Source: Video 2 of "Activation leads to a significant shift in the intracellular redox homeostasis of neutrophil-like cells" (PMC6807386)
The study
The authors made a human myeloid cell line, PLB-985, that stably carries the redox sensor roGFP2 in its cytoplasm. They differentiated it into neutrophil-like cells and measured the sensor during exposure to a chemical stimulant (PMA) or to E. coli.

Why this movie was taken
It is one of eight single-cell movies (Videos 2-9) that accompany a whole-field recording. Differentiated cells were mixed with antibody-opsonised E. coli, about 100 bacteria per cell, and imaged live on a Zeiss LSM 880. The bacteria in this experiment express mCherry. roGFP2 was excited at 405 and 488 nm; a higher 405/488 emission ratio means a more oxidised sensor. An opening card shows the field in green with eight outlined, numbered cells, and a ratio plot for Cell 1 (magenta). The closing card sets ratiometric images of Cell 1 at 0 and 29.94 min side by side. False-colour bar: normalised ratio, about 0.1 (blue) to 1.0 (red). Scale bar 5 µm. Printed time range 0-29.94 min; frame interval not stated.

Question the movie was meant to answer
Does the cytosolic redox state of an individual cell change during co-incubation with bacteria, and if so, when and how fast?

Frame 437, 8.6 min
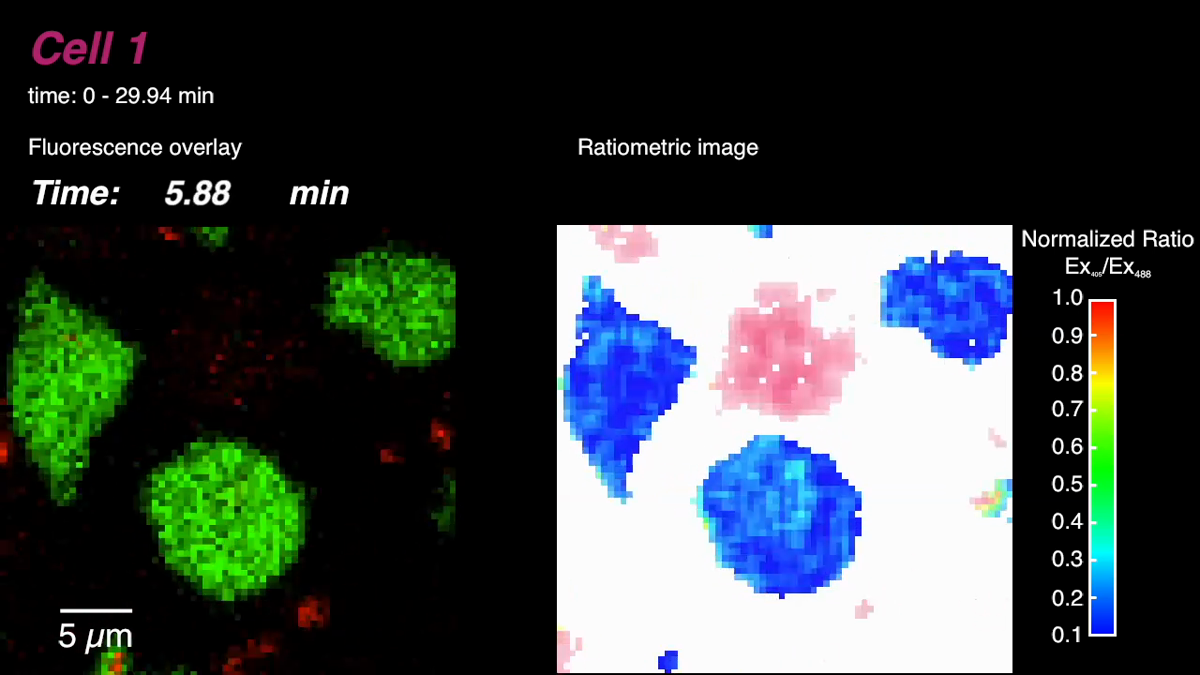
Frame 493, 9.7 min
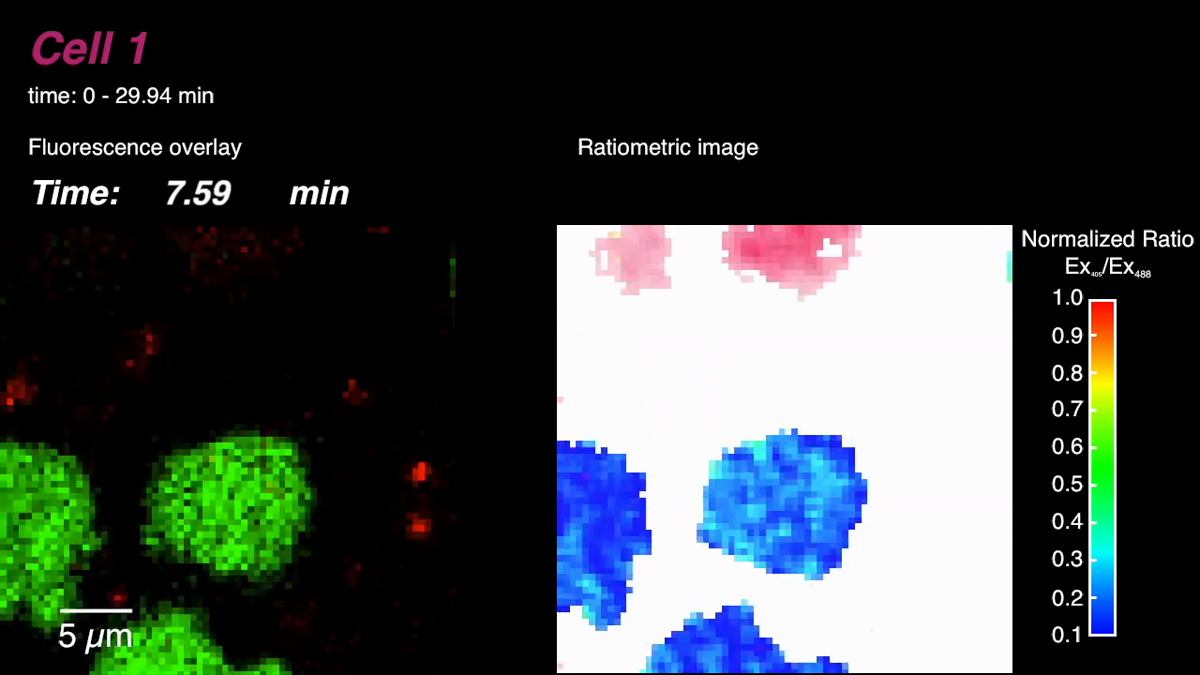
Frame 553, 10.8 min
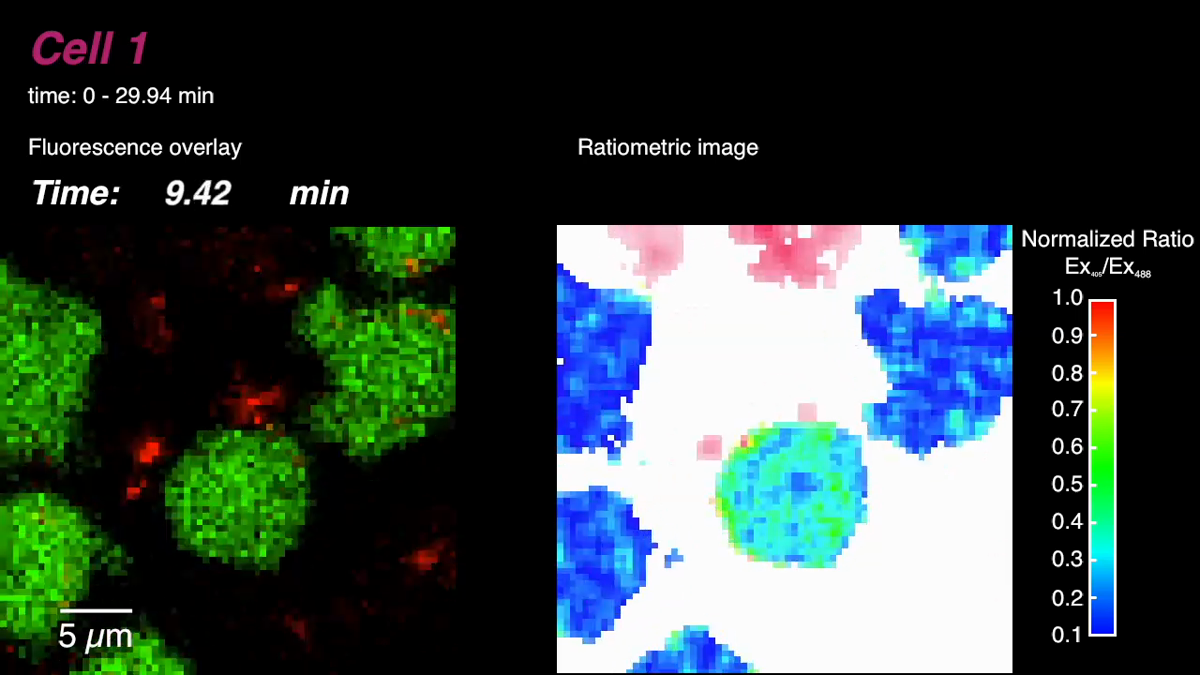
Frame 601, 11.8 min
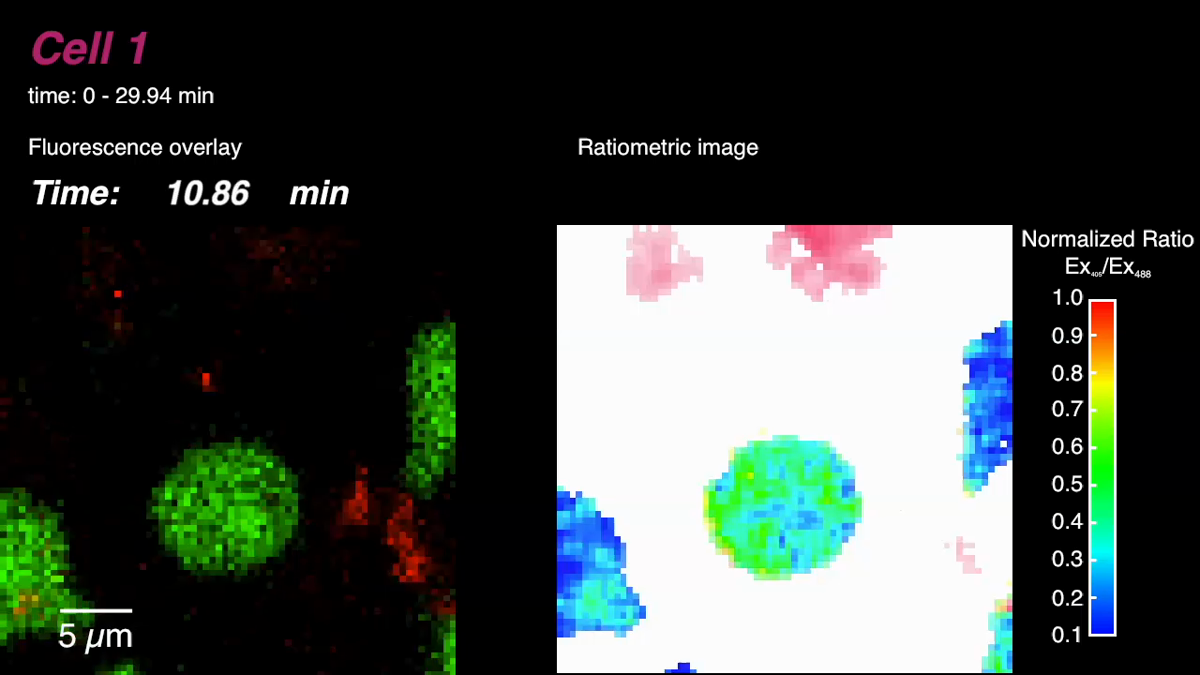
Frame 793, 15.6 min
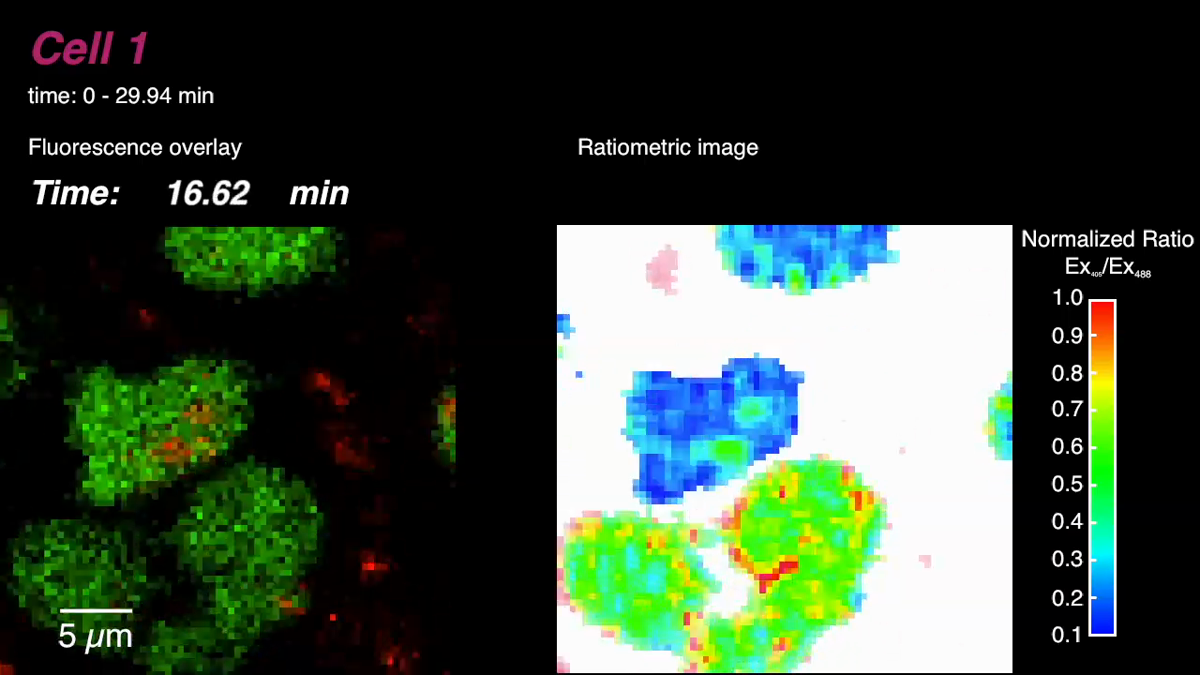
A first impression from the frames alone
Cytosol oxidises in two steps with a near-halt between them. Seen: Cell 1's median ratio rises from about 0.16-0.20 to 0.37 between about 7.3 and 10 min on the clock. It creeps to about 0.43 by 12.5 min, then reaches about 0.60 by 14 min. The printed trace has the same shoulder, but its fit is one line (0.03 per min), slower than the first step at about 0.08 per min. Known: the roGFP2 ratio is set by oxidant supply against glutathione- and NADPH-dependent reduction. Inference: the stall could be a temporary balance that then fails, or two separate oxidant bursts, for example successive phagosomes or a plasma-membrane phase and then a phagosomal one. A single slope would hide this.

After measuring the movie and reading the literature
Immune cell's interior oxidised with a pause
While meeting bacteria, one neutrophil-like cell's interior became oxidised in two quick rises with a near-halt of about three minutes between them, and what caused the halt could not be shown.

Two limits come first. The obvious trigger, bacterial contact, failed its test: red signal over the cell was above its usual rank at only 4 of 10 rise onsets in five cells, no better than random times (p = 0.65), though the measure does find overlaps visible by eye. And the movies cannot show entry in depth, oxidase activity or reductant levels, so the cause is open.

The pause itself is there. Cell 1 stays near 0.17 for seven minutes, climbs to 0.38 by 9.8 min, creeps near 0.40 until about 12.4 min, climbs to 0.60 by 14 min and slows again. Slopes are 0.082, 0.017, 0.109 and 0.019 per min. The authors' printed trace, digitised separately, gives 0.061, 0.008, 0.057 and 0.013, with a second step about half as tall. The display exaggerates step two but does not create it.

Is it redox or optics? From 9.8 to 11.4 min the displayed green and the 405 proxy are both nearly flat, and in each step they move in opposite directions, as roGFP2 oxidation requires. Cell 3 lost about 40% of both channels with its ratio steady, so dimming alone need not move the ratio. Two things weigh the other way. From 11.4 to 12.5 min both channels fall while a neighbour touches and the outline grows. And neighbouring cells, flat in step one, also rise during step two. I put a real pause at about 80%.

How general is it? Decoded colours show a pause or reversal in 3 of 4 other cells. Only Cell 4's is plain in the printed traces, and the outlines of Cells 2 and 4 were sometimes partial. I therefore claim Cell 1, with Cell 4 as firm company, not phagocytes at large.

What might cause it? Bacterial signal did sit on Cell 1's rim as step one began, and contact with another cell preceded step two. These are single coincidences. A changing oxidant supply, a balance that fails, and a partial optical effect all remain. Population data show that blocking NOX2 largely abolishes the response, but averages cannot show pauses.

The paper already plots the shoulder in Fig. 4B, under a single line, and smooths it in Fig. 4A; the text read does not mention it. What is left as new is small: in this cell one slope understates the fastest rate about twofold on the printed trace, and conceals a pause. Z-stacks, raw channels and NOX2 inhibition during the pause would decide its cause.

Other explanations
1. Temporary balance that then fails under steady supply (reductant exhaustion), about 25%. For: fits one stall. Against: Cell 4's reversals need supply to fall or reduction to gain. Not excluded.
2. Separate bursts from successive bacteria, about 10% (a special case of changing supply). For: mCherry on Cell 1's rim at 7.0-8.5 min as step 1 starts. Against: 4 of 10 onsets, p = 0.65; red over the cell at 1-2.4 min with almost no rise; none inside at 12.5 min. One optical plane can miss bacteria.
3. Step 2 triggered by contact with another cell or by re-spreading, about 10%. For: contact at 11.7-12.5 min just precedes it. Against: one event, no count.
4. Plasma-membrane then phagosomal oxidase phase, about 5-10%. Oxidase location is not imaged; pauses elsewhere are scattered in level.
5. Focus, thickness or overlap artefact, about 15%. For: 11.4-12.5 min intensity fall. Against: flat channels before that; the touching neighbour has a lower ratio; Cell 3 control.
6. Background bleed-through as the sensor dims: minor, raw channels unavailable.
7. Colour-map artefact: rejected, printed trace shows it.

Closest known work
Nearest opened: PMC6807386 (the source): plots this very trace with one slope. Left as new: only the description of the pause and its size.
PMC5839695 (opened, passages): same group; roGFP2-Orp1 inside E. coli oxidises within seconds of uptake. Differs: probe in the bacterium, no host-cytosol steps in the passages read.
PMC12444860 (opened, passages): repeated PI3K pulses on about 12% of zebrafish neutrophil phagosomes. Same: intermittence on a scale of minutes. Differs: no host redox read-out, and pulsing phagosomes showed no CellROX rise.
PMC10069903 (abstract only): biphasic roGFP2-Orp1 in plants at 1 and 6 h.
PMC3660327 (abstract only): p47-roGFP Nox reporter.
No paper found describing steps in cytosolic roGFP2 of single phagocytes (6 searches).

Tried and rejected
Bacterial overlap as trigger of rises: 4 of 10 onsets, p = 0.65, with working positive control; dropped. Onset times were picked by me from the ratio traces. Colour-map origin: rejected. Global change: excluded for step 1 only. Non-linear ratio: halt kept under six assumed calibrations. Independent noise: simulation. Population count from Video 1: only three usable risers. My earlier wording that steps are general is withdrawn.

